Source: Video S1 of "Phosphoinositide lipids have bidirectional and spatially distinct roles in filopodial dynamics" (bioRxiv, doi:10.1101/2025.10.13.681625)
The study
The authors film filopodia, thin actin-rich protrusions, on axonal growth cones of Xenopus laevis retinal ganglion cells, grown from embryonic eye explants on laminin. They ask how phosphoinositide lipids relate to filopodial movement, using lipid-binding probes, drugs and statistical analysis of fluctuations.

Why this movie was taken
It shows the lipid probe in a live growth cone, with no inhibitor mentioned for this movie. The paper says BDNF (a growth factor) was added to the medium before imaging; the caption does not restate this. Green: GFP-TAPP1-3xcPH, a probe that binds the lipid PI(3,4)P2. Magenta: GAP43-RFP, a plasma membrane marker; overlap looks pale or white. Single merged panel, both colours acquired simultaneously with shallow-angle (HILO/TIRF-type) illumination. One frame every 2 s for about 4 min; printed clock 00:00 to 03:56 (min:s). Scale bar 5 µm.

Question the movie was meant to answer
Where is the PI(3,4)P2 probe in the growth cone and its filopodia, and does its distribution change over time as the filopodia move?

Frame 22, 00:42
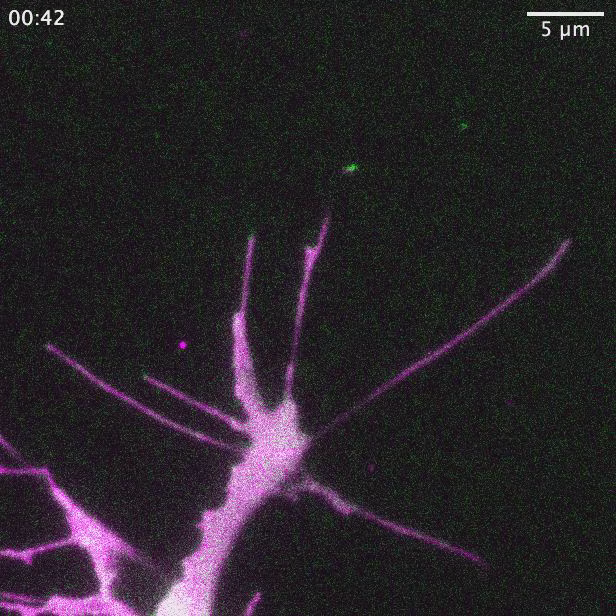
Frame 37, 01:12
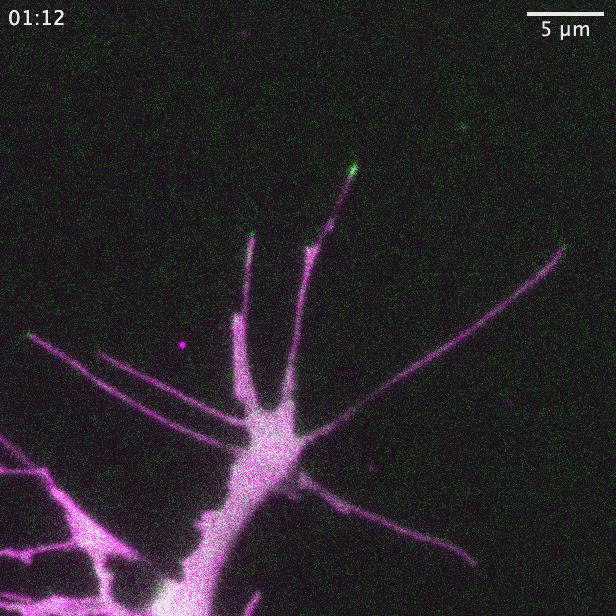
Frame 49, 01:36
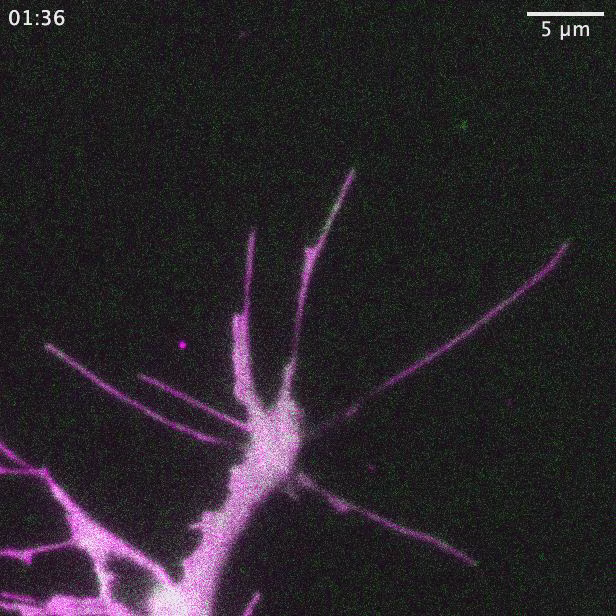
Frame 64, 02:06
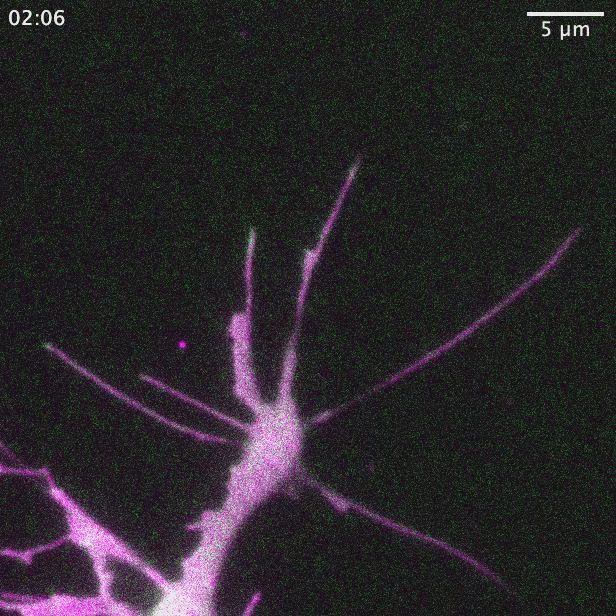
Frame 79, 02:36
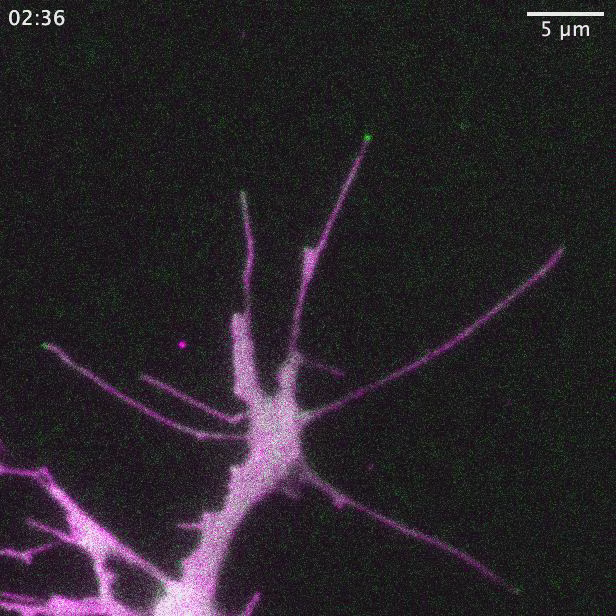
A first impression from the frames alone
Several filopodia lose tip PI(3,4)P2 almost together at about 01:20-01:36, as if one signal reached the whole growth cone. Seen: at 01:20 three well-separated filopodia carry probe at their tips. By 01:34-01:36 all three tip spots are gone, leaving paler probe along the distal shafts. In the same window the short side filopodium collapses by about 4 µm and the forward and longer side neighbours retract. Tip enrichment then stays low in most filopodia until about 02:20. My notes treated each filopodium as independent, and this episode is the main exception. Inference: a growth-cone-wide change in PI3K or phosphatase activity, calcium, contractility or membrane tension could act on top of local control. GAP43 still marks the shafts and tips, so a simple loss of focus explains it poorly. Chance overlap of a few independent oscillators remains possible.

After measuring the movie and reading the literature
Filopodial tip lipid losses coincide, probably by chance
In one growth cone, three of six finger-like protrusions lost a signalling-lipid spot from their tips within about 4 seconds of each other, but chance alone gives such a coincidence often enough, and in the leading one much of the spot appeared to slide back along the shaft instead of disappearing at once.

A growth cone carries many filopodia, and the question is whether their tip PI(3,4)P2 is switched separately or together. The first reader saw three tip spots vanish between 01:20 and 01:36 and suggested one signal for the whole cell. This is one episode in one cell, without a calcium, PI3K or force reporter, so the cause is untested.

The coincidence is in the pixels for three of six filopodia. After straightening them into kymographs and subtracting the probe expected from membrane, tip excess fell in the leader (50.6 to 23.5), forward neighbour (31.7 to 1.2) and, weakly, the long side filopodium (21.0 to 11.1), with half-drops at frames 42, 44 and 43. The short side filopodium lost 4.2 um in a few seconds. Specks, body signal and sharpness were steady, and GAP43 rose at two of the tips that lost probe.

The shared-signal reading is not supported. Tip excess was uncorrelated between filopodia over the movie (mean r = -0.03, p = 0.62), in a test that found an injected common signal of 0.7 SD in 96% of trials. Shifted traces gave an equally strong three-filopodium drop in 30% of cases. The lower-right filopodium kept its level and turned to extension, and two of the three losers recovered by 02:00-02:18 while the leader stayed low. Against this, the mean drop score peaks at frame 42, and for the three filopodia chosen after the fact p = 0.08. A single brief common event is not excluded.

The losses also look different. In the forward and long side filopodia the spot faded as extension turned to retraction, in line with the paper's extension-linked enrichment; rising membrane signal explains part of the long-side change. In the leader the tip was nearly still, and an excess patch moved 3.6 um rearward at about 11 um/min. That is one clear slide in one of six filopodia, with shorter excursions in two of six; none of three in Video S2 showed it. Its brightness roughly halved, a spot stayed at the tip and summed excess rose then fell, so transport is not separated from a wave of lipid turnover. The two side filopodia moved together (r = 0.71, p = 0.014, uncorrected), which hints at local mechanics.

The paper analyses each filopodium against its own movement and, in what I read and opened, reports neither synchrony nor travelling patches. The nearest known result is shaft-mobile TOCA-1 puncta (PMC11006392); heterogeneity within one growth cone is known for VASP (PMC5626553). Verdict: a real near-coincidence, most likely chance overlap of local events.

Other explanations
1. Growth-cone-wide signal (PI3K/phosphatase, calcium, tension), about 10%. For: three half-drops within 4 s; mean drop score peaks at frame 42; three left/forward filopodia turn to retraction at frames 41-43. Against: chance tests; lower right unaffected and turning to extension; leader's decline starts at frame 34; body GFP flat.
2. Regional event on the left/forward side (contractility, adhesion release, traction), about 12%. For: adjacent side pair moves together (r = 0.71), short one kinks near its base. Against: 0.014 does not survive correction for 15 pairs; no force or calcium readout.
3. Focus, illumination or bleaching, about 3%. Against: specks, body and sharpness steady; tip GAP43 rises while GFP falls. It does apply to Video S2.
4. Ratio artefact from membrane build-up at retracting tips: contributes. Tip GAP43 rises about 20 grey levels in two filopodia, about 8-9 units of excess. It does not explain the forward neighbour (raw tip GFP about 60 to 22) but may explain much of the long-side drop.
5. For the sliding patch: a travelling wave of lipid synthesis/turnover, or the shaft settling back into the illuminated layer (it was dim at frames 20-33), instead of transport. Not excluded.

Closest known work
Nearest: PMC11006392 (Blake 2024, opened by keyword passages), same lab and cells. Tip TOCA-1 correlates with extension in a subset; of 107 TOCA-1 puncta in four growth cones, 21% localised to filopodia, at tips or mobile within the shaft, and 34% moved inward to the central domain; cluster splitting or vesicle retrograde movement proposed. Same: tip component and mobile shaft puncta. Left as new: the same kind of shaft movement for a PI(3,4)P2 probe (1 clear long slide), and a negative synchrony test in one cell.
PMC5626553 (Filopodyan 2017, opened by passages): VASP-responding and non-responding filopodia coexist in one growth cone; a filopodium retracts as its tip VASP is lost. Differs: Ena/VASP, not lipid.
PMC10022686 (opened by passages): MYO10 could tether lamellipodin at tips against retrograde flow. Differs: cancer cells, no lipid imaging.
PMC5077179 (myosin 10 intrafilopodial movement), PMC3907062 (STIM1 filopodial calcium), PMC9068697 (cofilactin in growth-cone filopodia): search openings only, not opened; leads only.

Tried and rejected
- First, unconstrained patch track on the leader locked on the residual tip spot (-0.23 um/min): rejected in favour of an endpoint-constrained path checked against the montage.
- Automated GAP43 bead track jumped to the branch point: its -3.0 um/min is not used, and the statement that the patch outruns bulk flow is withdrawn as untested.
- Forward-neighbour patch path also had imposed endpoints; kept as a description only because the montage shows the patch.
- Lower-right tip position after frame 70 unreliable; not used.
- Excess and velocity correlations both tested, 15 pairs each; only the side pair's velocity stood out, uncorrected.
- 'Summed distal excess is conserved' rejected: it rises and later falls.
- Video S2 as replication of synchrony rejected because of blur alternation.

